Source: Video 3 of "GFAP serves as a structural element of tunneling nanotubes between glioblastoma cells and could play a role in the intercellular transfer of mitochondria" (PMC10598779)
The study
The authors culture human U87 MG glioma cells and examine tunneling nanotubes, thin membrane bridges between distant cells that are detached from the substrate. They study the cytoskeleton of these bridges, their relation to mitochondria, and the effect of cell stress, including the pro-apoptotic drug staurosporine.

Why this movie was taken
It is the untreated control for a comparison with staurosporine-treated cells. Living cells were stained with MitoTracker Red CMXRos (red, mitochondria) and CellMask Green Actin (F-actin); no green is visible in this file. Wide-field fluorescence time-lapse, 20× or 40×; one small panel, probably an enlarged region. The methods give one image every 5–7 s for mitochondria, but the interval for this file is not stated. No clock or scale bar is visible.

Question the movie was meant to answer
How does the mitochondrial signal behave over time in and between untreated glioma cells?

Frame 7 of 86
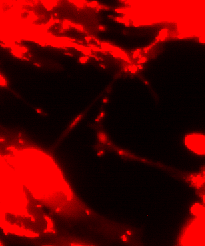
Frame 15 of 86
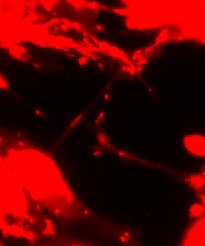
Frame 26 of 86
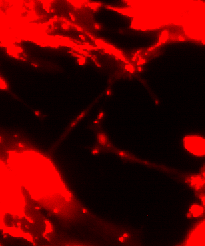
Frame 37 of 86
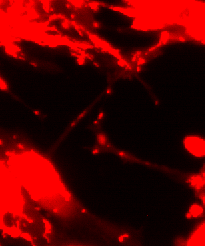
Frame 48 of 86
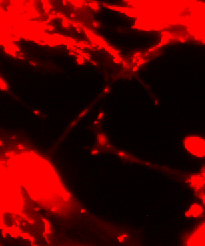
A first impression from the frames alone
Two thin tubes meet, share a stem and reopen as a fork, as if exchanging attachments. Seen: in frames 1-15 the bridge is straight and the thread with the punctum runs beside its upper part. By frame 18 the bridge is kinked at the punctum, with one broad faint stem above it. From about frame 35 the stem opens into one limb toward the first cell's arm and another toward the junction, while a faint thread still links the punctum to the pair below. Known: membrane tubes under tension can zipper, slide and form three-way nodes, and U87 nanotubes joined at junctions have been described [PMC10931022]. Inference: the contact may have zippered down to the punctum and then reopened with limbs regrouped, which could change which cells are linked. Simple crossing, adhesion without fusion, or a lamella retracting between two anchors also fits. The order of zippering, stall and reopening is more informative than a static node.

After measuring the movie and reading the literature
Two cell bridges overlap, then form an X
In one event in drug-stressed brain tumour cells, a side thread and a straight bridge look like a single bent stem for a while and later like an X, which fits two touching tubes that keep their own paths better than an exchange of attachments, although the image cannot prove either.

What would decide this could not be run: no z-stack, second membrane colour, bleaching or cutting exists for this one-channel wide-field file. This is one event, seen in 0 of 2 other independent movies (38).

A straight bridge runs from a lower cell to the point where two upper cells meet. A thinner process with a bright mitochondria-stained spot approaches it from the right. The first reader saw them share a stem and reopen as a fork. The fork is there. The side process already overlaps the upper bridge in the first frames, and above that place only one line is resolved (6, 25). The spot closes on the bridge line, from 9 px away to 3.8 px by frame 18 and close to zero from about frame 46 (24). The stem becomes about twice as bright by frames 19-22 and fades again (32). The fork may open high up by frames 19-22 and is clear near the spot by frames 44-50 (32).

The kink is less secure than it looks. Measured around the spot it seems near 60 degrees, but the spot lies beside the bridge; corrected, it is about 25-37 degrees, against about 10 in the first frames. The lower slope and the stem centroid barely change, so a straight bridge hidden beneath a brighter second line would look the same (6, 24, 32).

Late in the movie the shape is an X. Lower bridge and right limb are within 11 degrees of straight, while pairing the bridge with the left limb would need 48. For the thread the contrast is weak, 15 against 24 degrees, on a very faint limb (32). Spot and bridge also shift left together by about 4 px (6, 24). Two touching lines that keep their courses fit best, but cargo on the bridge, a retracting sheet, or a crossing in projection remain open. Exchange of attachments is neither shown nor excluded, because the shared stem is unresolved. Adhesion, tension and zippering are inferred.

The background needs correcting. Movies 3 and 4 are identical in every pixel (14), and the field is the staurosporine panel of Figure 4D, where the 0 and 10 min images show the spot before and after it reaches the bridge (15, 16). There is therefore no matched control. The authors mark mitochondria, and no discussion of the node was found (4, 7, 20).

Joined nanotubes in U87 cells (27), merging nanotube bundles (34) and zipping axons (28) are known. What is left as new is a single live sequence of overlap and fork in stressed glioma cells.

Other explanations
(a) A lamella between two anchors moves down and then retracts, leaving two ribs: about 20%. For: a dim web fills the V and the limbs emerge from the lamella edge; stem brightness rises and falls. Against: does not explain why the punctum closes on the bridge line.
(b) Crossing in projection with no contact: about 18%. For: X geometry, nearly unchanged lower bridge slope, stable centroid. Against: punctum and bridge move together late.
(c) Exchange of attachments or a fused node: about 10%. For: an unresolved shared stem comes first, so identity could be lost there. Against: 48 deg bend required for bridge-left.
(d) Drift, splice or display artefact: about 2%. Staurosporine-induced cell shrinkage may cause the movements; untested.

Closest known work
Nearest: PMC10931022 (opened, passages): U87 TNTs with triple and star-shaped junctions and branched ends. Same cell line; static geometry in the passages read. Left as new: only the time sequence, in one event.
PMC5478281 (opened, passages): axon shafts zip and unzip by adhesion against tension, and simple crossings are distinguished. Same type of process, other cell type; there force was tested, here not.
PMC6341166 (opened, passages): apparent single TNTs are bundles with N-cadherin links, sometimes merging into one stem. Structure, not live rearrangement.
PMC12587739 (opened, keyword search only): U87 TNTs under drugs; the searched terms gave no account of junction remodelling.
PMC11900186 (not opened, abstract): bulges at tubular junctions of retraction fibres.

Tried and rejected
My first reading of a roughly 60 deg bend as evidence of force: withdrawn, because angles about an off-line punctum inflate it and the slope and centroid data speak against it (6, 24, 32). Video4 as a repeat: pixel-identical (14). Resolving bridge and thread inside the stem: not possible at this pixel size (6, 32). Stem brightness as proof of two tubes: a lamella would do the same (32). Speed in micrometres: not reported, since scale and frame interval are not stated for the file. First screening script failed (33), redone (38).

